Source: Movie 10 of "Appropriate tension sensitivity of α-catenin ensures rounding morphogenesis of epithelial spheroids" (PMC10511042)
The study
The authors culture human epithelial cells (R2/7, an α-catenin-deficient DLD-1 subclone, re-expressing wild-type or mutant α-catenin) in suspension in non-adhesive V-bottomed rectangular microwells, and test how α-catenin's tension sensitivity affects the shape of the cell mass.

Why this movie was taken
It illustrates the cell-tracking analysis. It is a computed plot, not raw fluorescence. Nuclei labelled with H2B-GFP were imaged by confocal microscopy from 6 h after seeding for 11.5 h and located in 3D. Each small square is one cell's XY position, its colour giving depth (colder = closer to bottom). Lines join neighbouring cells; line colour gives the correlation r between their 3D displacements since the previous frame (bar: -1, colder, to +1, hotter). The printed number is the frame number (1200–1499); the matching figure legend gives 10 s per frame. Two groups of points are shown; what distinguishes them, the α-catenin version, the meaning of the large white squares and the spatial scale are not stated.

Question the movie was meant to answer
How do neighbouring cells move relative to each other in the aggregate over time?

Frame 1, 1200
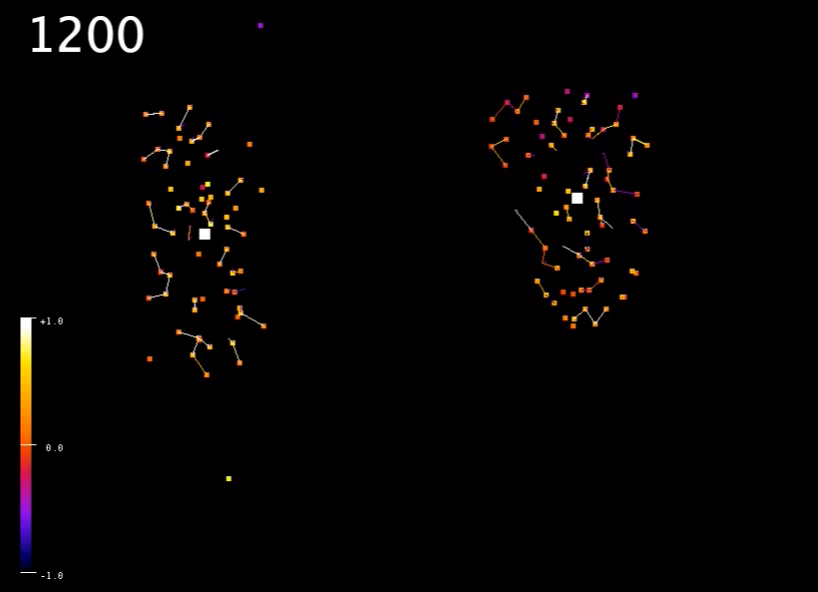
These α-catenin-deficient epithelial cells, re-expressing a wild-type or mutant α-catenin, have only each other to hold, because the microwell wall is non-adhesive. From other work, α-catenin couples the cadherin–β-catenin complex to actin, and actomyosin pulling opens its middle region, which recruits vinculin and strengthens the junction (PMC8091058, PMC4843013). Junction strength and contractility together should therefore set whether cells slide past one another or move as a coherent mass, and so what shape the mass takes. The experiment probes this by asking whether neighbouring nuclei, marked with H2B-GFP, step in the same direction.

Both cell groups are already gathered, about 9 h 20 min after seeding: one forms a long, narrow band (about 190 µm), the other a broader mass (about 160 µm) tapering at one end, with several deeper cells at its wide end. In the band, most linked neighbours move nearly in parallel (r close to +1), with few exceptions. The tapered group is mixed, with strongly correlated pairs beside uncorrelated and some opposed ones, suggesting more local rearrangement. Mechanical coupling could explain the band's coherence, but so could drift of the whole mass, and a single 10 s step cannot separate them.

The study's raw H2B-GFP movie shows the tapered group's nuclei in this same arrangement, labelled wild type. The band lies outside that view, so its α-catenin is not stated.

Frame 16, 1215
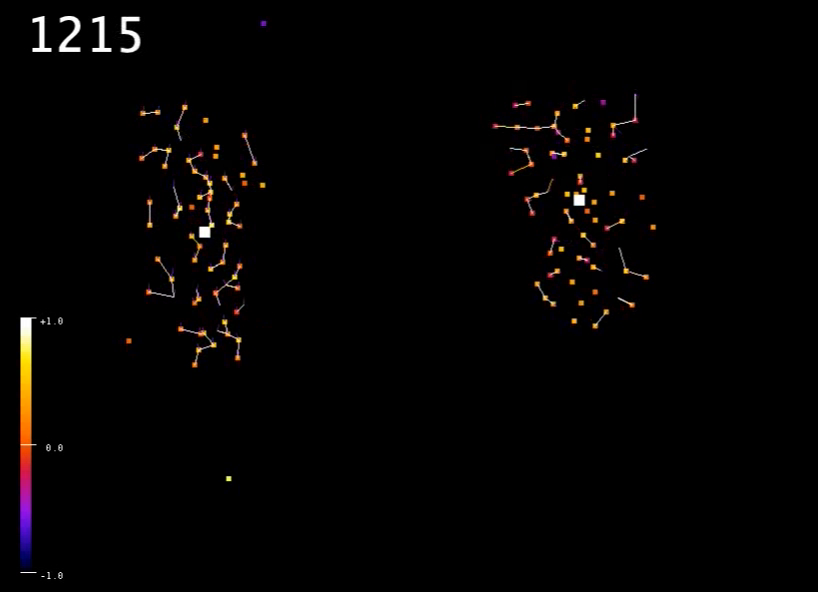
Over these two and a half minutes (at 10 s per frame) both cell groups hold together, and the band shortens slightly: the nuclei at its end nearest the stray marginal cell creep inward while the opposite end stays put, reducing its length by roughly 4%. One-sided compaction fits cells pulling on each other through cadherin junctions and actomyosin, though settling or sliding of that end would look alike. The tapered group keeps its outline.

Most linked neighbours in both groups now step almost in parallel. The tapered group's mixed correlations at 1200 had largely vanished within two frames, so my earlier suggestion that it rearranges more locally is not supported. Short opposed links still come and go in both groups, probably partly from changing nuclear detection. Shared high correlation could mean coupling or drift of the whole sample.

The stray cell beside the band moves steadily outward, against the shortening, so it is probably poorly attached to the mass.

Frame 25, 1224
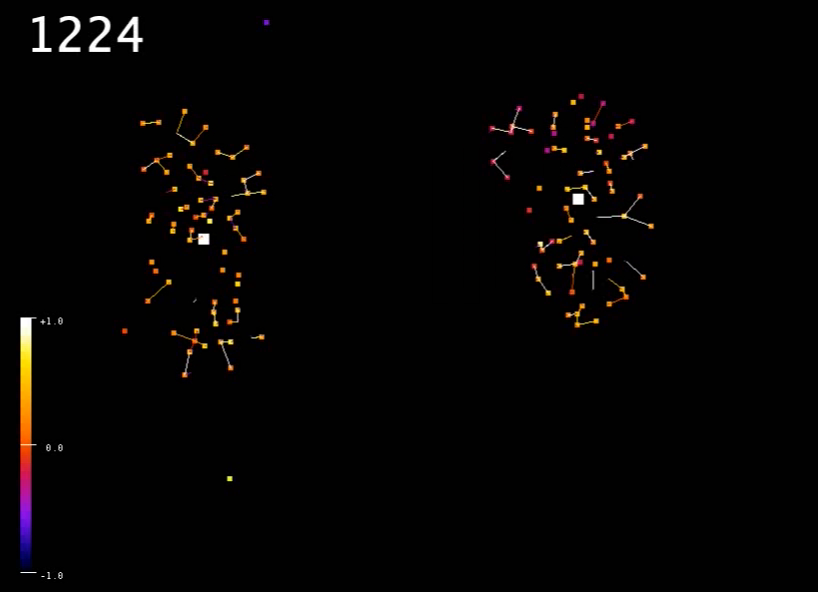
The band of cells shifts as a unit along its long axis, toward the end beside the stray cell: nuclei at both ends move by about 2–4% of its length, with much of this in the last 20 s or so. The tapered group and isolated cells barely move, which argues against whole-sample drift. The band could be sliding along the non-adhesive well as one body held by cadherin junctions, or internal contractility could be shifting it; this plot cannot separate them.

The nuclei that crept inward by 1215 move partly back, but the opposite end follows them, so the band stays about 3% shorter than at the start. The slight compaction therefore outlasts this slide, though it is too small to be sure of. The stray cell moves outward and opposite to the band, again suggesting weak attachment.

In both groups, strongly parallel pairs now sit beside weakly correlated ones, and the mix changes within frames. Small nuclear jitter and detection error probably dominate many 10 s steps, so a moving band need not show uniformly high r.

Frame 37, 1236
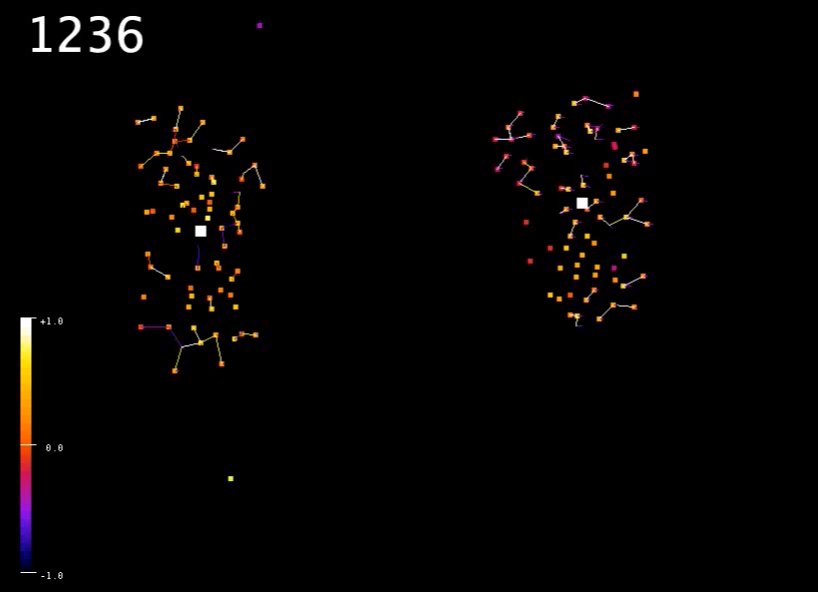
The stray cell beside the band now reverses and moves in toward the band, slowly at first and faster over the last minute. The nearest band nuclei move the other way to meet it, so the gap between them roughly halves. The plot now links them as neighbours, and the link's negative r at 1236 fits convergence rather than loss of coordination. This weakens my reading of poor attachment: the cell may be tethered, with cadherin contact and actomyosin drawing it in, or it may be crawling or settling back. No membranes are visible to decide.

The band's end nearest this cell swings sideways by about 3% of the band's length, while its far end moves less. That suggests slight bending or pivoting of a cohesive body. The earlier slide along its axis partly reverses, so it was not sustained.

The tapered group largely keeps its outline. Many nuclei in both groups carry no visible link at 1236. Strongly opposed links are drawn almost black on a black ground, so a gap may hide opposition or a nucleus not matched to the previous frame; it does not show that cells have separated.

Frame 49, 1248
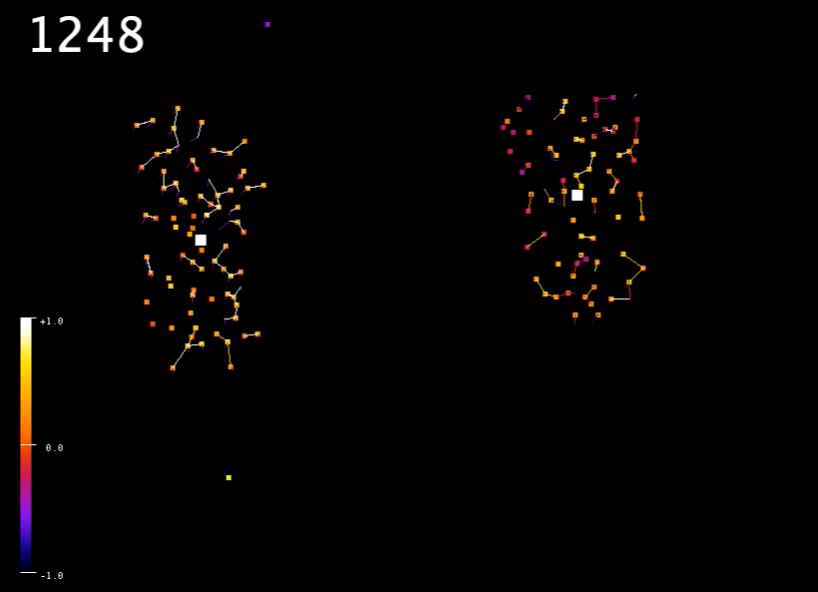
The stray cell keeps moving in and now behaves as part of the band's flank. Its gap to the nearest nucleus shrinks by about another third, and their link, opposed at 1236, is mostly positive afterwards as both shift the same way. This supports reattachment over passive drift, perhaps with cadherin contact and actomyosin drawing it in, though crawling could look the same. Nearby, two nuclei at the band's end steadily separate while the overall outline holds, so cells still rearrange locally within a cohesive body.

The tapered group moves toward its wide end, mostly in the first minute: the flank facing the band advances about 5% of the group's length, the far flank about half that, the narrow tip hardly. My view of this group as nearly static therefore needs revising. Unequal advance suggests deformation or partial rotation. Links are mostly near +1 during the early movement but more mixed by 1248, as expected if shared motion slows and nuclear jitter dominates; altered junction coupling need not be involved.

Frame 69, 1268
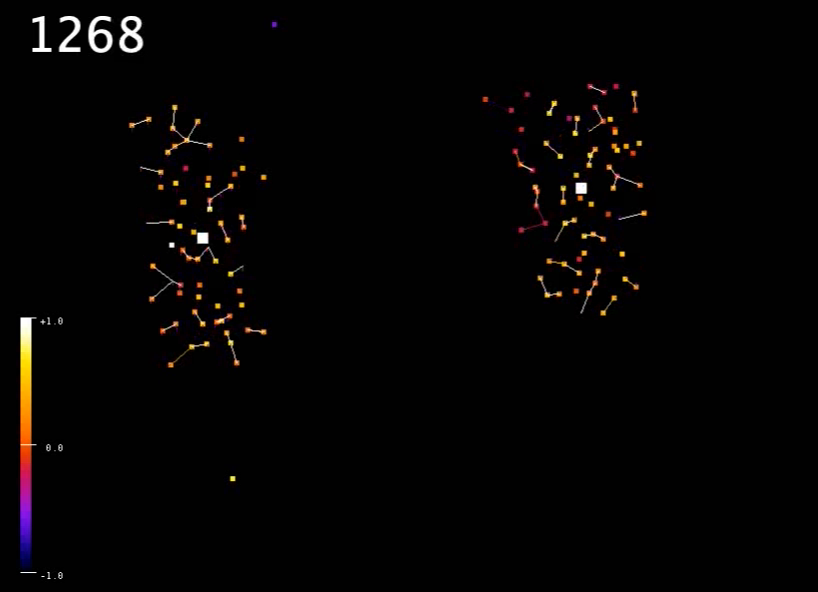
The tapered group spreads at its wide end while its narrow end barely moves. Its corner cell facing the band advances steadily outward, widening this end by roughly 15%. The isolated cells shift slightly the other way, so drift cannot explain it. The corner cell's links are near +1 through 1258–1265 although its gap to the neighbour slowly grows: cells can move in parallel and still separate through unequal speeds. By 1268 that link is strongly negative and the gap has grown by about a third since 1258. Probably the cell is crawling or being pushed outward while its junction yields or stretches; without membranes, loss of contact is unproven.

The band nearly keeps its length. Its formerly stray cell stays beside the flank nucleus it joined, their gap narrowing a little and their link near +1 at 1268, which further supports attachment. At the band's opposite end, another linked pair, never part of that event, moves outward together with constant spacing. Links in the band are mixed midway but mostly near +1 at 1268, as both masses have just shifted slightly toward the tapered group's wide end. Part of that coherence may therefore be common motion, rather than stronger α-catenin-dependent coupling.

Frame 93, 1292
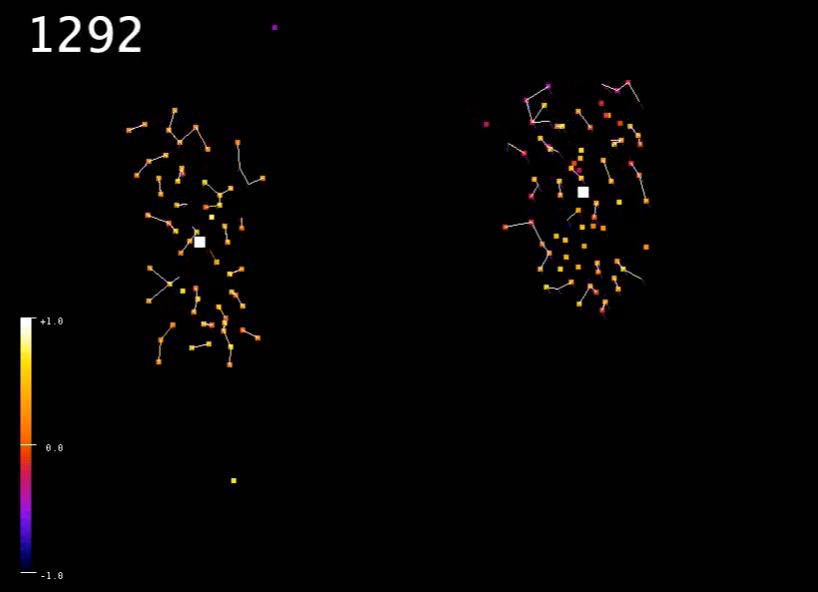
The tapered group now swings or shears: over roughly the last 40 s its wide end moves away from the band by about 7–8% of the group's length, while the narrow tip hardly moves and the isolated cells stay nearly still. Many links at that end are near +1, so these neighbours move together, as expected for a mechanically connected region.

The corner cell's outward advance stops. From about 1284 it slips back along the flank as its neighbours withdraw, and its gap to the nearest one grows by about two-thirds. Probably this contact yields or stretches, though its intermittent link does not prove detachment. Both nuclei also plot deeper, so settling may contribute. Farther along this flank, two nuclei edge outward with nearly constant spacing, suggesting they remain attached.

The band keeps its length to within about 1%. The rejoined cell, when plotted, still sits between its flank neighbours and is linked to them near +1 by 1292. An end nucleus beside it shifts outward, mostly before 1278, so small rearrangements persist within a cohesive mass. The far-end pair drifts sideways together.

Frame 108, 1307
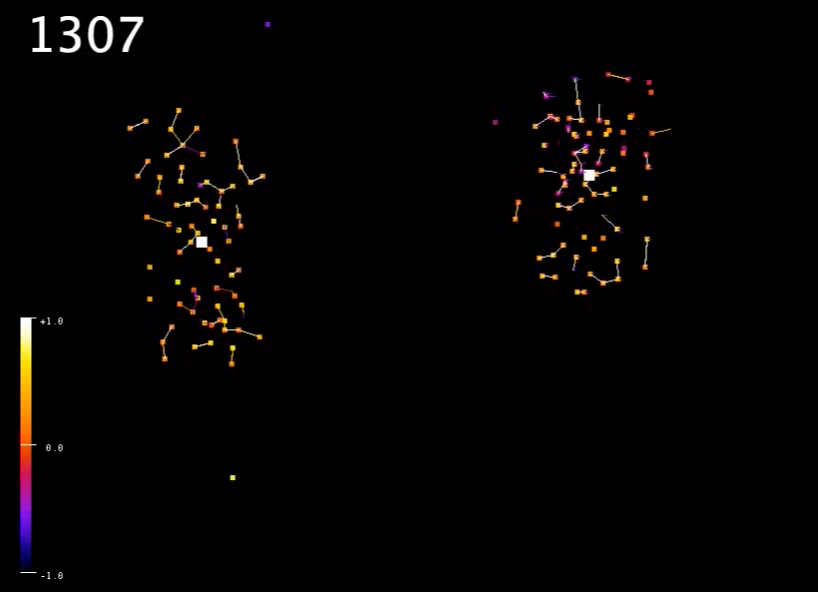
The tapered group now slides toward its wide end, bringing along the tip that had been nearly still. Between about 1294 and 1304 nuclei at both ends move roughly 5–8% of the group's length this way. One nucleus at the tip's corner draws in somewhat farther, so the tip becomes blunter, but overall length changes little. The isolated cells shift much less, arguing against drift. Cadherin junctions could carry the mass as one body, as could sliding or tilting in the well, and the movement has mostly stopped by 1307.

On the flank facing the band, the pair of nuclei I described edging outward pivots by about 75°, from pointing outward to lying along the flank. They stay linked and end closer together, so these cells probably remain attached while turning about each other. In the raw H2B-GFP movie both have clumped, condensed chromatin and stand clear of the mass in plan, so they are probably rounded cells in mitosis, free to roll. The corner cell returns partway toward the mass, so its withdrawal was not lasting; it remains unlinked and plots deeper.

The band barely changes shape, although a few internal pairs oppose each other at 1307.

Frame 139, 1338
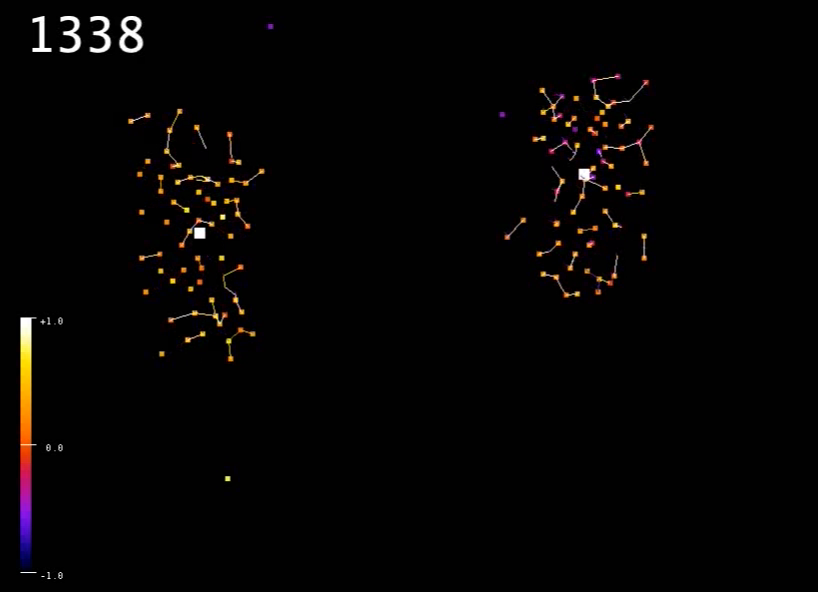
The two cells on the tapered group's near flank, which faces the band, keep turning about each other. If identities are followed by nearest position, one nucleus swings outward from its partner's wide-end side to its tip side by 1328, while the partner shifts much less; the cell that began nearer the mass is now the outer one. The low or negative r at 1312 fits this rotation, since turning partners step in different directions. Their gap widens by about half between 1322 and 1328, then mostly closes, with r near +1 by 1338. A stretchable cadherin contact under actomyosin tension could do this, though loose rolling of two rounded, mitotic-looking cells is at least as likely. The tapered group otherwise ends near its earlier length.

The corner cell goes unplotted, then reappears deeper and closer to the mass. The raw movie still shows a nucleus there, so it was probably just not detected near the bottom.

The band slides by about 2–3% of its length toward the far-end pair, away from where the stray cell rejoined, mostly after 1328, while the isolated cells hardly move. This is opposite to the slide at 1224, again supporting motion as one cohesive body rather than sample drift.

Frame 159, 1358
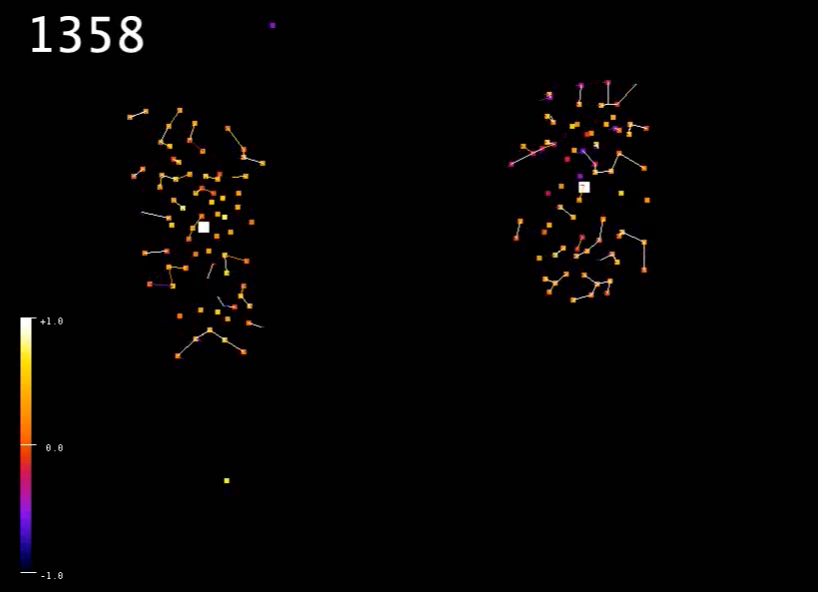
The band now pivots or bends as well as sliding. Nuclei at the end where the stray cell rejoined swing sideways toward the tapered group by about 5–6% of band length, mostly from 1345 onward, while the far-end pair hardly moves sideways. Links across the swinging end are near +1 at 1358 and isolated cells barely move, so these neighbours move together rather than drifting with the sample. Cadherin junctions coupled to actomyosin could transmit this motion, though passive rolling in the well would look similar.

On the tapered group's near flank, the turning pair folds inward between 1348 and 1355: the outer nucleus swings in, their spacing falls by about a third, and they end roughly along the flank. One or both go unplotted midway, so identity is probable, not certain. A contact that stretched and recoiled would fit, as would two rounded cells rolling together.

Two nuclei are plotted farther along this flank from about 1348. The deeper one is linked to the mass at 1358 and matches the nucleus the raw movie follows in from the corner cell's place, so the corner cell has probably come back to the flank.

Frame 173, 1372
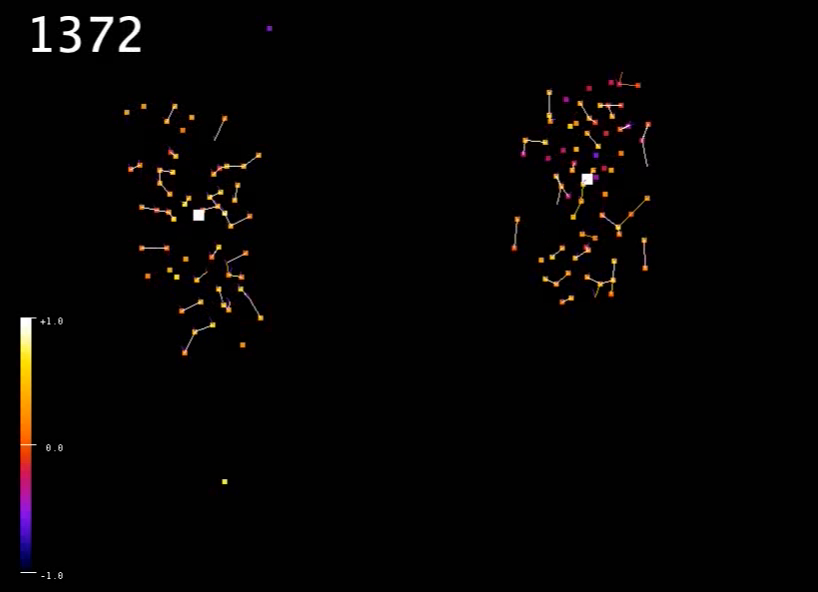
The band slides again toward the far-end pair, mostly after 1367: nuclei at both ends shift about 2–3% of its length, while the isolated cells hardly move or shift slightly the other way. The sideways swing of its opposite end adds only a small step at one corner, by 1363, then stops. Junctions could carry the band as one body, but sliding in the non-adhesive well still fits.

On the tapered group's near flank, the turning pair separates along the flank, its gap widening by over half, fastest between 1367 and 1370. Their r is near zero or negative at 1363–1367, then near +1 at 1370–1372 once they move together. Their contact has probably stretched again, or these rounded cells have rolled apart, so 1355's folding was not lasting.

Nearer the wide end, the protruding deep nucleus, probably the corner cell, moves outward until about 1363, then inward by roughly 8% of the group's length. It is linked to neighbours by 1372, as expected if it has regained contact. Junctional pulling or settling could explain this.

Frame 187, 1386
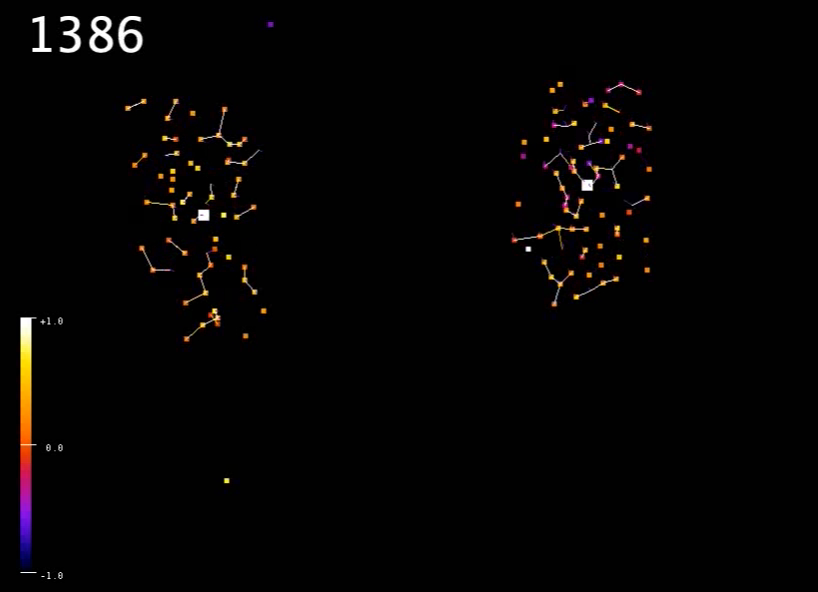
Both cell masses shorten slightly, each from one end. In the band, nuclei at the end facing the shallow, distant isolated cell move inward by 3–5% of its length, gradually from about 1374, while the opposite end shifts only 1–2% the same way. This adds to the slow shortening under way since the start, and the band is now about a tenth shorter than at 1200. The tapered group's outermost deep nuclei at its wide end retreat by only about 2–3% of its length, many near +1 with their neighbours. The masses draw in from opposite directions, which argues against common drift. Actomyosin pulling through cadherin junctions could do this, but tilting or settling could too.

Cells still rearrange within these masses. At the tapered group's tip, two nuclei roughly double their spacing, mostly by 1379, blunting the tip. On its near flank, the former turning pair separates by another fifth or so by 1377, then both keep that spacing as they move toward the wide end. One repeatedly links to an inner neighbour instead, suggesting changing neighbours, though lost contact is unproven. A very shallow point beside it appears only at 1386 and may be a false detection.

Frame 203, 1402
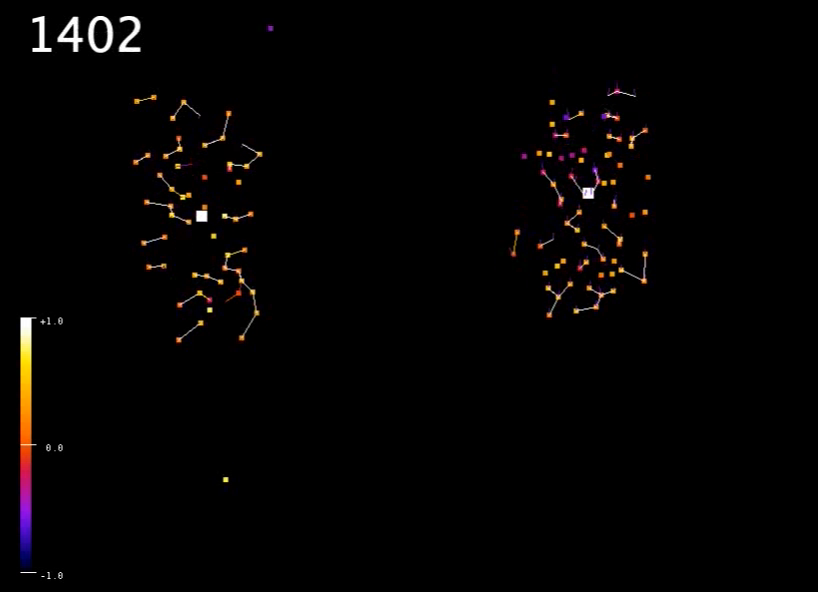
The tapered group now slides toward its narrow end without shortening. After 1394, nuclei at both its ends move this way by about 5% of its length, with much of the wide end's shift by 1397, and many links at 1402 are near +1. Cadherin junctions could carry the cells together, as could passive sliding or settling. The shallow isolated cell stays still but the deep one shifts slightly the same way, so depth-dependent drift may contribute.

On the near flank, the former turning pair moves about twice as far and closes its gap by roughly 40% by 1397, then relinks directly. This weakens my suggestion of changing neighbours; the contact probably stretched and recovered. The inner neighbour's link disappears although its spacing barely changes, so a missing link does not mean detachment.

The band gradually pivots. Its far-end pair moves toward the tapered group by about 4% of its length, while the end where the stray cell rejoined moves away by about 3%, partly undoing 1358's swing and fitting a cohesive body that rocks.

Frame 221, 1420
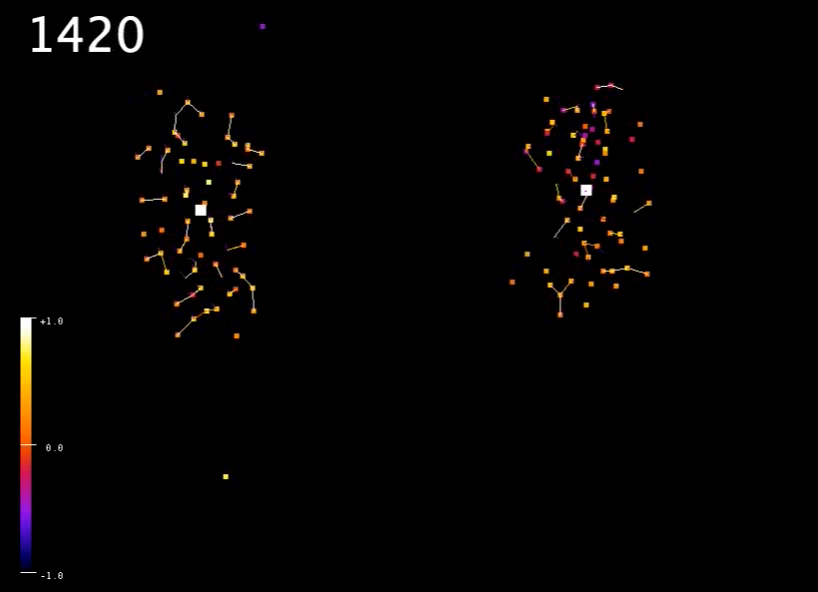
Two cells on the tapered group's near flank keep sliding along it. By 1420 this former turning pair has moved about 12–14% of the group's length toward the tip, while the tip nuclei make little net progress along that axis. These cells are therefore slipping past others rather than being carried along. The outer one swings outward by 1405, and their gap widens by more than half by 1417, so 1402's closing was temporary. In the raw movie both still have condensed chromatin, so these are probably rounded mitotic cells rolling over their neighbours; crawling with a stretched cadherin contact is also possible, and their missing direct link does not prove detachment.

The group's slide toward its narrow end continues to about 1408, then reverses. Meanwhile it pivots or shears: the tip nucleus moves away from the band by about 5% of its length, while several wide-end nuclei shift toward the band. The deep isolated cell also shifts that way, so drift may contribute, but cannot explain the opposite movement at the tip.

The band holds together, shifting about 2% toward its far-end pair, partly shared with the shallow isolated cell.

